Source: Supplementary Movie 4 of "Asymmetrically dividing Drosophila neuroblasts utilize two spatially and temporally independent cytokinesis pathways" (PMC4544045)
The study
The authors film neuroblasts, the neural stem cells of the fly, in intact dissected third-instar larval brains, and test how the mitotic spindle, cortical polarity proteins and the chromosomal passenger complex protein Survivin each contribute to cytokinesis.

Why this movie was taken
It is the wild-type reference for comparison with mutant, RNAi and drug-treated neuroblasts. The larval neuroblast expresses Sqh::GFP (green), the tagged regulatory subunit of non-muscle Myosin II, and mCherry::Jupiter (white), a spindle/microtubule marker. Neighbouring brain cells may also show signal. The caption describes a merged movie on the left and the Myosin channel alone on the right, but the frames supplied show only one merged panel. Spinning-disc confocal, one frame every 30 s; the printed clock (h:mm:ss) runs from 0:00:00 to about 0:14:00 over 29 frames. The scale bar is labelled 2 µm in the frames (the caption says 5 µm).

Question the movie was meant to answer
In a wild-type neuroblast, where is Myosin during division, and how do the cleavage furrow and the spindle behave over time?

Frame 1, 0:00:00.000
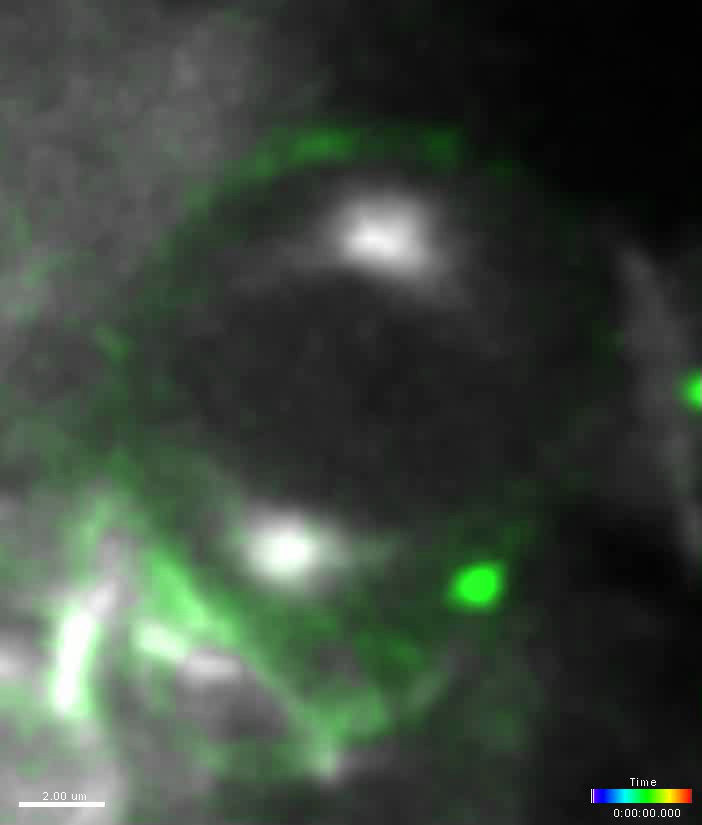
This is a larval neuroblast, a large neural stem cell that divides asymmetrically to renew itself and bud off a small ganglion mother cell (GMC). Sqh::GFP reports non-muscle Myosin II, the motor that contracts the cortex, while mCherry::Jupiter marks microtubules. In neuroblasts generally, apical polarity proteins and the spindle both help place the furrow: Myosin clears from the poles, apical first, and concentrates at a basally shifted ring. The wild-type movie sets the baseline for how these cues, and Survivin's complex at the central spindle, guide cytokinesis.

The cell is most likely in late prophase. Two centrosomes have separated to nearly opposite sides of the nucleus and each nucleates a compact aster, yet no microtubules cross the large, Jupiter-poor space between them, so the nuclear envelope is probably still largely excluding tubulin and no spindle has formed. Myosin lines the rounded cortex thinly and unevenly, stronger over the upper aster, with no equatorial band or furrow. The small Myosin-rich cells crowded beneath the lower aster are probably earlier progeny, which would make that side basal, though no polarity marker confirms it. The intense Myosin spot near them may be a remnant ring from a previous division, but this is a guess.

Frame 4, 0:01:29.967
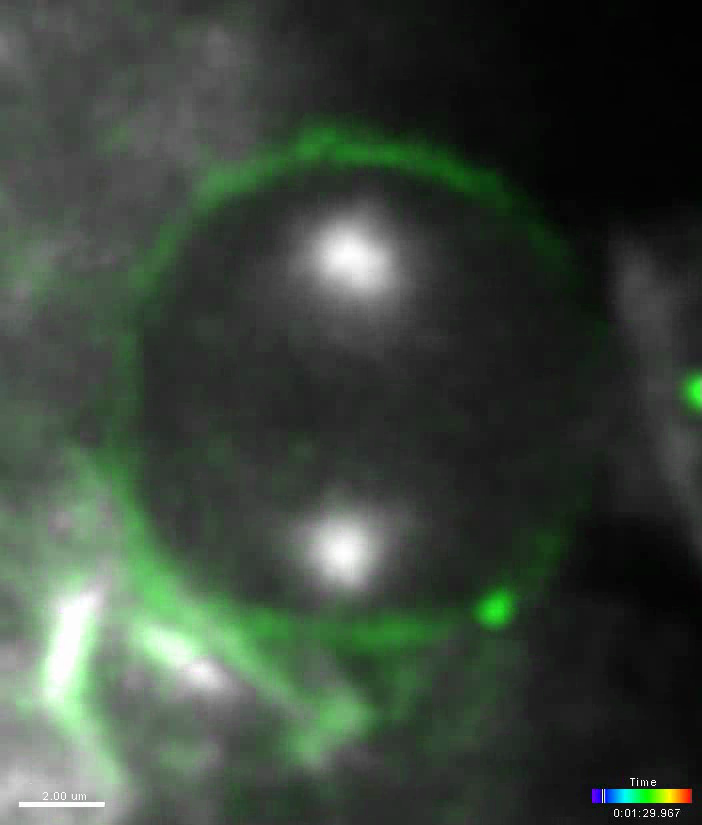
The neuroblast is rounding up and entering prometaphase, probably through nuclear envelope breakdown. The sharp edge of the Jupiter-poor nuclear space fades, and the asters lose the flanking microtubules that curved around it. By the end, faint microtubule signal extends inward from both asters, as expected once tubulin can reach the chromosomes, though no nuclear envelope marker confirms this and no bipolar spindle is visible yet. The lower centrosome moves sideways until it lies almost directly opposite the upper one, setting the early spindle axis toward the presumed basal progeny.

Meanwhile, Myosin gathers most clearly over the apical pole, where its signal rises by about 70%, while one flank stays thin, and the tapered basal side becomes a smooth curve. The rounding probably reflects mitotic Rho–Rho kinase activation, which would stiffen the cortex and make room for the spindle. The apical gain fits the apically directed actomyosin flow that starts close to nuclear envelope breakdown in neuroblasts (PMC8641948), although local recruitment or focus could contribute. Myosin covers both poles, so it has neither cleared nor formed an equatorial ring. The intense Myosin spot shrinks, then partly recovers at the basal cortex, consistent with a remnant but not proving it.

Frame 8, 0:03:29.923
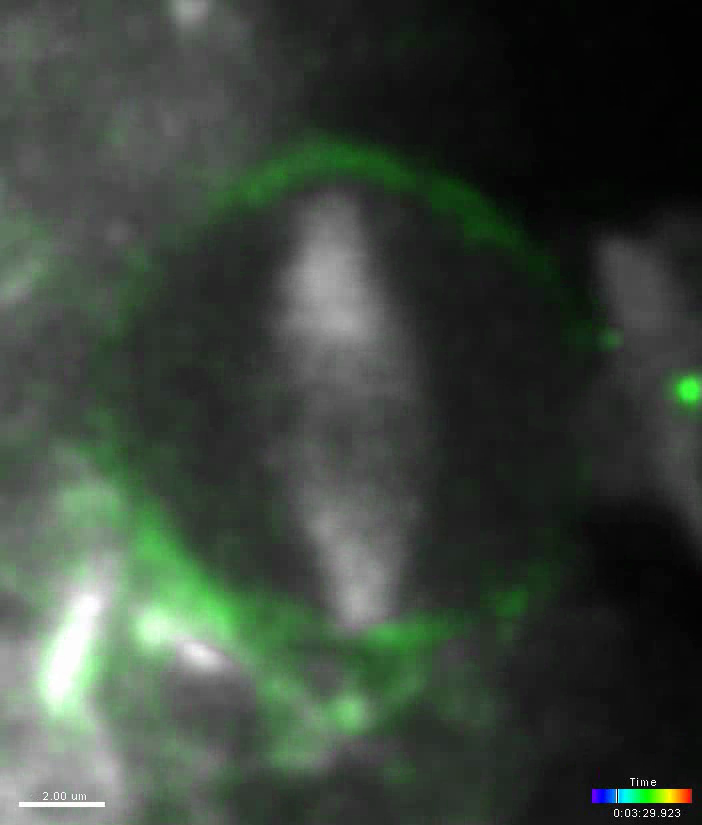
The neuroblast builds its bipolar spindle in about two minutes, moving through prometaphase toward metaphase. Jupiter-labelled microtubules first extend faintly inward from both asters, then join into a continuous spindle that lengthens and narrows at its ends until the lower pole meets the presumed basal cortex. This rapid invasion of the former nuclear space supports the earlier inference of envelope breakdown. A Jupiter-poor patch near mid-spindle probably holds the chromosomes, but without a DNA marker their alignment is unproven. The bright aster foci fade as the spindle fills, probably because microtubules redistribute, although the centrosomes may also be leaving focus. The upper half stays denser, which may reflect the stronger apical centrosome known in neuroblasts, or just spindle tilt.

Myosin still caps both poles and thins along the flanks, so neither polar clearing nor equatorial recruitment has begun: a complete-looking spindle does not yet trigger a furrow. The intense basal spot dimmed early to a faint trace, leaving its identity as a remnant ring unresolved.

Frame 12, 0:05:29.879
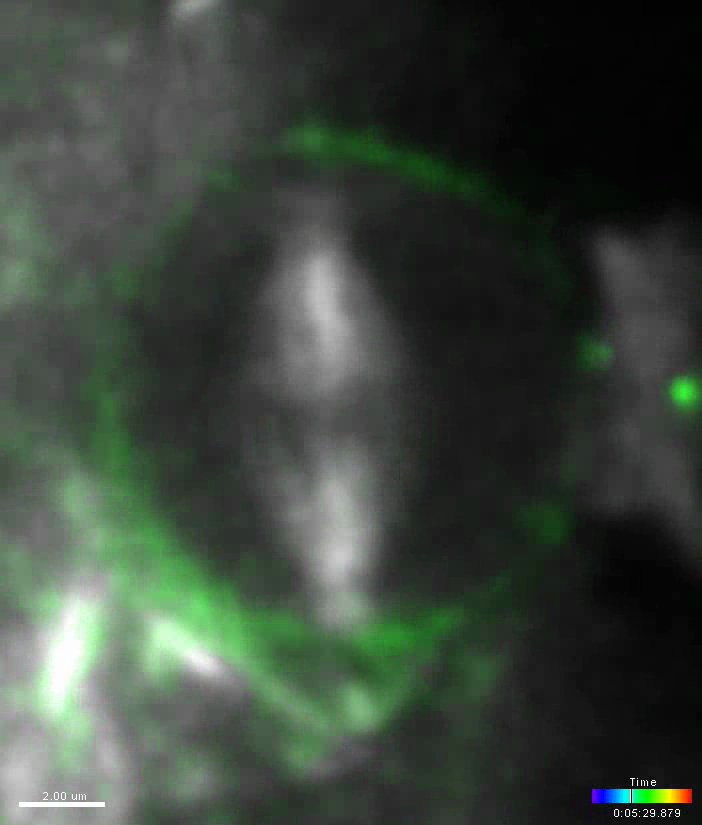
The neuroblast has probably reached metaphase and is holding there, its spindle settling while the checkpoint waits for all kinetochores to attach. Jupiter now marks two dense half-spindles tapering to the poles around a persistent Jupiter-poor band, where the chromosomes have probably aligned. The halves are now similarly dense, which weakens the earlier suggestion of a stronger apical half. The spindle briefly tilts, its basal end swinging sideways, then returns to the apical–basal axis within about 30 s. This fits the metaphase spindle rocking known in neuroblasts, where cortical dynein pulls on astral microtubules. The dense apical half then sits slightly farther from the cortex, with only faint signal between them, through slight shortening or focal tilt.

Myosin still lines both poles. The apical layer looks thinner and patchier by the end, but this could be focus rather than the start of clearing. With no equatorial band, indentation or anaphase elongation, cytokinesis has not begun.

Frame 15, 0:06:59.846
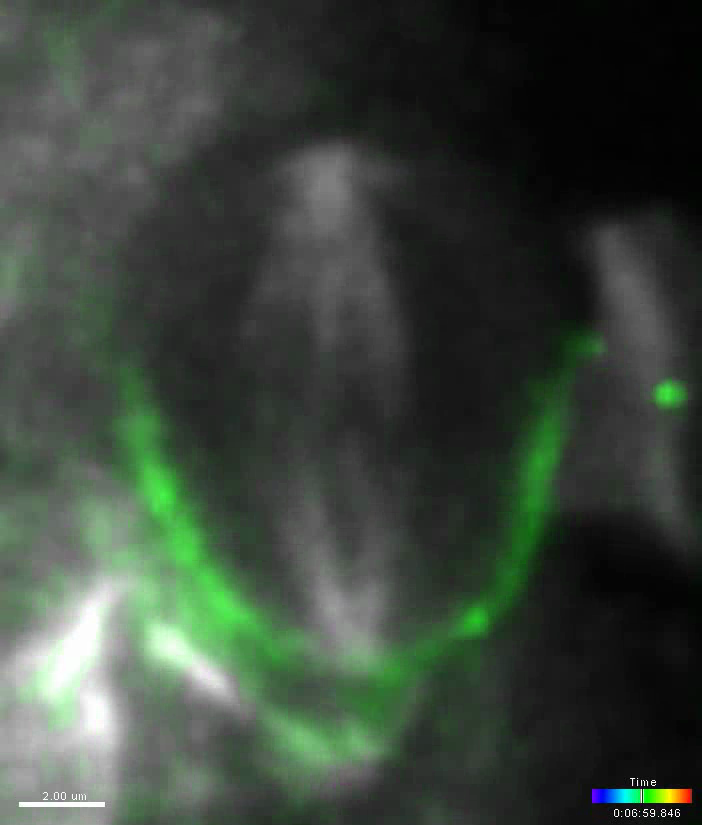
The neuroblast enters anaphase and breaks its cortical symmetry. Over the first minute, the dense Jupiter half-spindles retreat toward the poles and dim, as expected if kinetochore microtubules shorten while pulling chromatids apart, though no DNA marker shows this. The spindle then lengthens, its apical end broadens near the cortex, and the remaining microtubules separate into thin, splayed bundles. No compact central spindle is visible yet.

Myosin now leaves the apical cortex steeply, its signal nearly halving in the first 30 s and becoming undetectable by the end. This is much faster than the slow apical thinning in metaphase, so clearing proper probably starts with anaphase; other neuroblasts begin it about 20 s after anaphase onset (PMC5680339). As it disappears, Myosin strengthens along both flanks and still covers the basal pole, forming a cup rather than a ring. This fits the basally directed cortical flow shown by photoconversion in neuroblasts (PMC5680339), although local loss and recruitment could look similar here. The flanks straighten toward a tapered basal half, probably because the Myosin-rich cortex contracts while the apical cortex relaxes. Polarity cues probably drive this apical-first clearing; no furrow has formed. A small Myosin spot reappears on the basal flank, close to where the intense one faded, perhaps the same structure back in focus.

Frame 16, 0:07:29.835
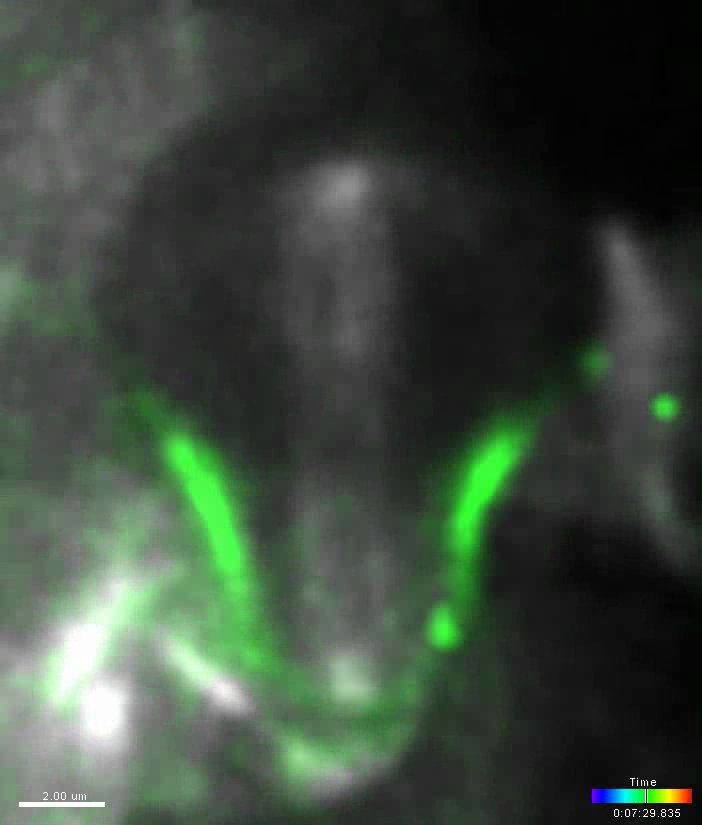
The neuroblast starts its cleavage furrow as the Myosin cup narrows into a basally shifted band. Within 30 s, Sqh::GFP concentrates into two intense flank segments, probably the ring in cross-section, while fading from the upper flanks and weakening near the basal pole. Basal clearing has therefore probably begun after apical clearing, although signal from the adjacent cells makes its extent uncertain. Cortical flow from both sides or local Rho-driven recruitment could concentrate Myosin this way.

The band is already contracting: the cell narrows there by roughly a quarter to a third, one flank turns concave, and the Myosin-free apical cortex stays broad and round. This outlines the unequal split into a large neuroblast and a small GMC. The returning Myosin spot brightens at the basal end of that concave flank.

The spindle barely lengthens. Its microtubules fade into loose, nearly parallel bundles, with compact foci at both poles. Myosin lies mostly basal to the spindle's midpoint, and no dense central spindle is visible, but spindle signals are not excluded. In other neuroblasts, centralspindlin reaches bundled and cortex-contacting microtubules before this lateral Myosin enrichment and is needed for it (PMC5680339), and in another wild-type neuroblast of this study, Survivin::GFP already bands the spindle equator at the Myosin-cup stage. Polarity cues and sparse anaphase microtubules probably place this early furrow together.

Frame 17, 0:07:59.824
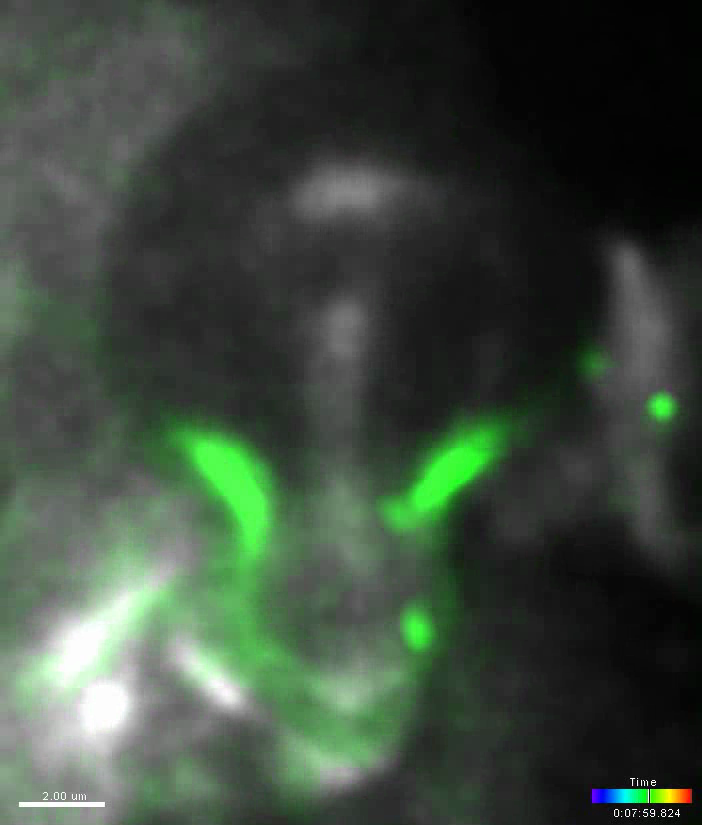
The neuroblast's contractile ring now closes quickly, nearly halving the opening between its cut edges, from about 4.7 to 2.7 µm in 30 s. Myosin compacts into two shorter, thicker segments that bend inward. The side bearing the basal cortical spot seems to lead, but only because a small, dimmer Myosin bead lies ahead of its thick segment; the segments themselves are nearly level, so uneven ingression is not established. Below the furrow, the presumptive GMC rounds up, while weak Myosin remains on its cortex, so basal clearing is incomplete.

The loose microtubules resolve into a narrow central bundle passing through the furrow, the first compact central spindle visible here. Constriction began before this compaction, but that does not show it began without spindle signals, because the chromosomal passenger complex and centralspindlin can occupy looser anaphase microtubules. The bundle probably now helps sustain and position ingression. The furrow still lies about 1.5 µm basal to the midpoint between the poles. Jupiter-poor gaps separate the bundle from broadened polar signals, probably where the separated chromatids sit. The poles barely move apart, so spindle elongation is not driving this step.

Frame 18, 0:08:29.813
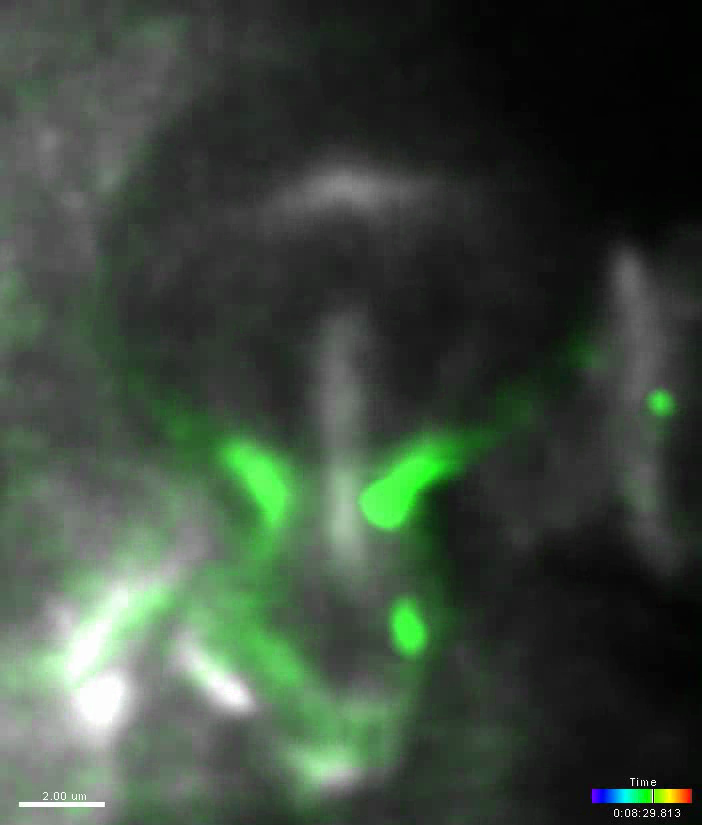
The contractile ring keeps closing, but more slowly: the opening between its cut edges shrinks by about 40%, from 2.7 to 1.6 µm. Myosin compacts at the inner edges, most clearly into a rounded tip on the side that carried the bead, so this tip may combine ring edge and bead, and relative ingression of the two sides cannot be judged.

The central spindle tightens as the ring closes. Its Jupiter signal forms a straighter, denser bundle, now brightest at and just basal to the furrow rather than at its apical end. The ring may be gathering antiparallel microtubules, while centralspindlin and the chromosomal passenger complex stabilise them and sustain local Rho activation; cause and effect cannot be separated here.

Faint Myosin now lines the future neuroblast's flanks above the furrow. This fits the Myosin efflux known in neuroblasts, in which ring Myosin spreads outward over the cortex from mid-closure, as photoconversion showed (PMC5569077), though this movie alone cannot exclude fresh recruitment. The apical pole stays clear. Apical microtubules spread into a shallow arc, perhaps draped over the segregated chromatids as telophase approaches.

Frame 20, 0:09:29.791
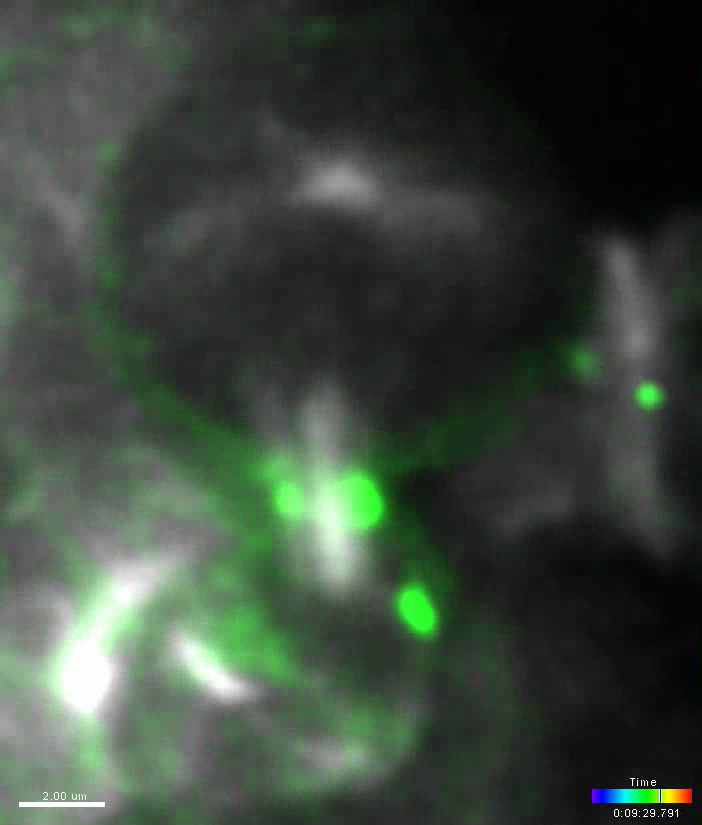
The contractile ring nears the end of ingression, pressing the central spindle into a compact, midbody-like bundle. The opening between its cut edges falls from about 1.6 µm to 1 µm or less, losing about 0.5 µm in the first 30 s and 0.2–0.3 µm in the next. Myosin condenses into rounded spots flanking the microtubules, first on the side that carried the bead. The slowdown probably reflects resistance from the packed bundle and ring disassembly as it shrinks. Both sides remain visible, so closure is incomplete and abscission is not shown.

The bundle shortens from its apical end while Jupiter brightens at and just basal to the ring. This suggests that antiparallel microtubules are being compacted and stabilised, with the chromosomal passenger complex probably helping, while loose outer microtubules depolymerise.

In the neuroblast, faint Myosin now reaches farther up one flank, as expected if efflux from the ring continues. In other neuroblasts this returning cortical Myosin raises contractility at the poles and helps adjust furrow position (PMC10238489). Apical microtubules resolve into a focus, probably the centrosome, with faint arms arching over a wide Jupiter-poor region where the nucleus is probably re-forming: telophase. Myosin thins along the GMC cortex.

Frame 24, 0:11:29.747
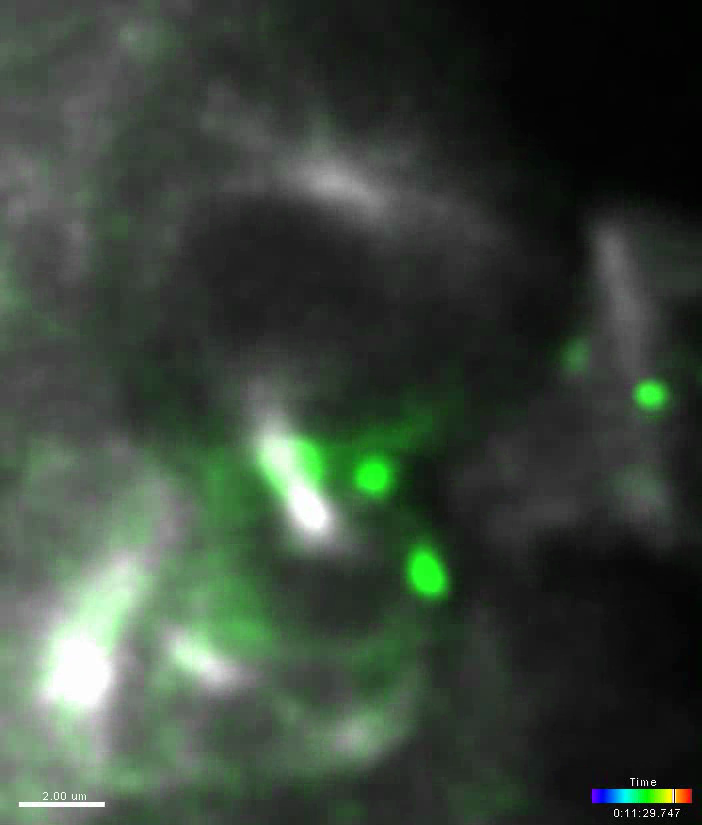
The neuroblast has essentially finished ingression, and its ring is maturing into a midbody. Within the first minute, Myosin gathers into one mass around the microtubules, leaving no resolvable opening, while Jupiter brightens sharply, especially on the GMC side, as the bundle compacts. Centralspindlin and the chromosomal passenger complex probably help hold this antiparallel core together. A bridge persists, so abscission is not shown. The midbody tilts and shifts away from the side that carried the bead, perhaps under uneven pull from the daughters or neighbours.

A round Myosin spot separates from the ring on that side as this happens, probably the bead that had ridden with the furrow edge. It could be a shed ring fragment or an older remnant.

In the neuroblast, Myosin first spreads up one flank to near the apical pole, is strongest there around 10:00–10:30, then fades by the end. Meanwhile the Jupiter-poor region becomes smaller and rounder beneath the apical microtubules, consistent with nuclear reassembly. The coincidence fits other neuroblasts, where Myosin leaves the cortex as the nuclear envelope re-forms (PMC10238489), probably as the Rho activator Pebble returns to the nucleus (PMC5569077). A dark zone in the GMC probably marks its own nucleus.

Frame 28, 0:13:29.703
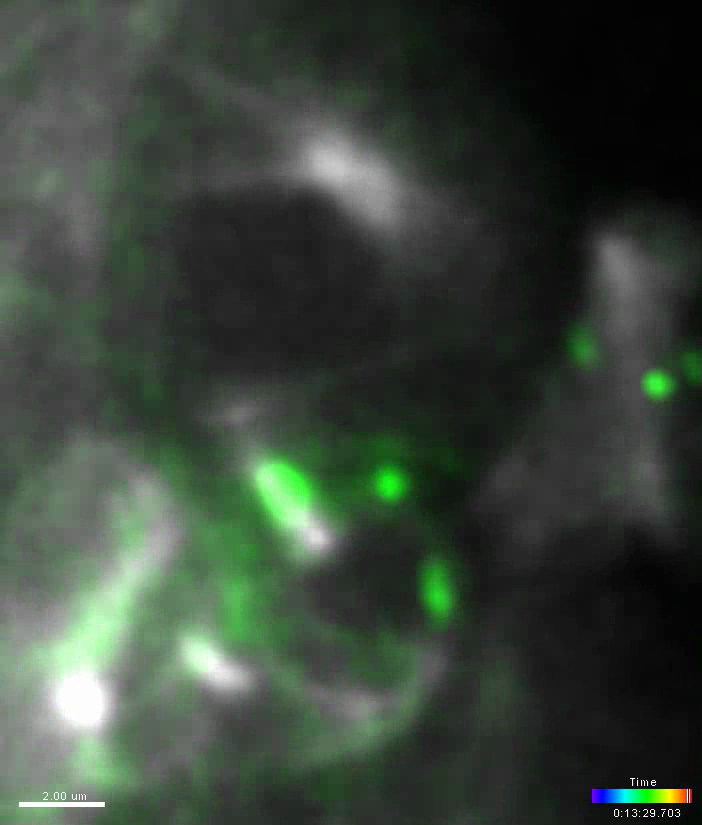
The neuroblast is settling into interphase while its midbody persists but loses microtubules. Over these two minutes the Jupiter signal of the bridge dims and shortens at both ends. The tail toward the neuroblast thins until only a faint piece remains near the nucleus, and the bright GMC-side end shrinks to a small tip. Myosin stays concentrated in one compact oval, so the ring remnant is outlasting much of the bundle it compacted. Gradual microtubule loss commonly precedes abscission, but no cut is visible. A nearby rod, also part Myosin and part Jupiter, persists among the presumed progeny and may be an older midbody, suggesting such bridges can be long-lived.

Meanwhile, the neuroblast's apical microtubules brighten into a broader focus with fine arms over the nucleus. In neuroblasts generally, the apical centrosome stays active through interphase, which fits. The Jupiter-poor nucleus enlarges slightly and sharpens, probably through import-driven growth. The detached Myosin spot remains separate but shrinks steadily, losing nearly half its bright area, so it is probably losing Myosin or leaving focus; its origin is still unresolved.

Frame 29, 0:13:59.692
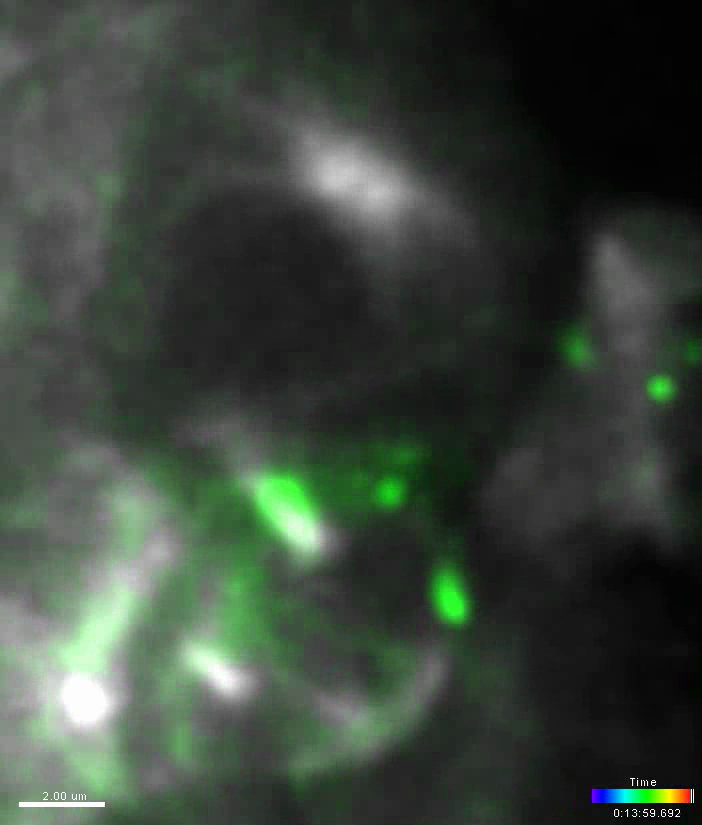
The two daughters stay joined by a midbody, and the system changes little in this last 30 s. Myosin keeps its compact oval, now overlapping more of the Jupiter tip on the GMC side. A diffuse Jupiter tail again reaches from the oval toward the neuroblast nucleus, so some of the microtubule loss I described may have been the bridge tilting out of focus. Abscission is still not shown. The detached Myosin spot keeps shrinking, while the spot at the GMC's outer edge recovers from a one-frame dip that was probably focus.

The neuroblast keeps its broad apical microtubule focus above a round, Jupiter-poor nucleus, consistent with early interphase.

Overall, this wild-type cell cleared Myosin apically first, gathered it into a basally shifted ring while its midzone microtubules were still loose, then closed the ring around a compacting bundle within a few minutes. That order alone cannot separate polarity cues from early spindle signals. In this study's spindle-less rod mutant neuroblast, Myosin still clears apically and starts a basal furrow that then reopens, so polarity probably can begin furrowing but the spindle is needed to complete it.

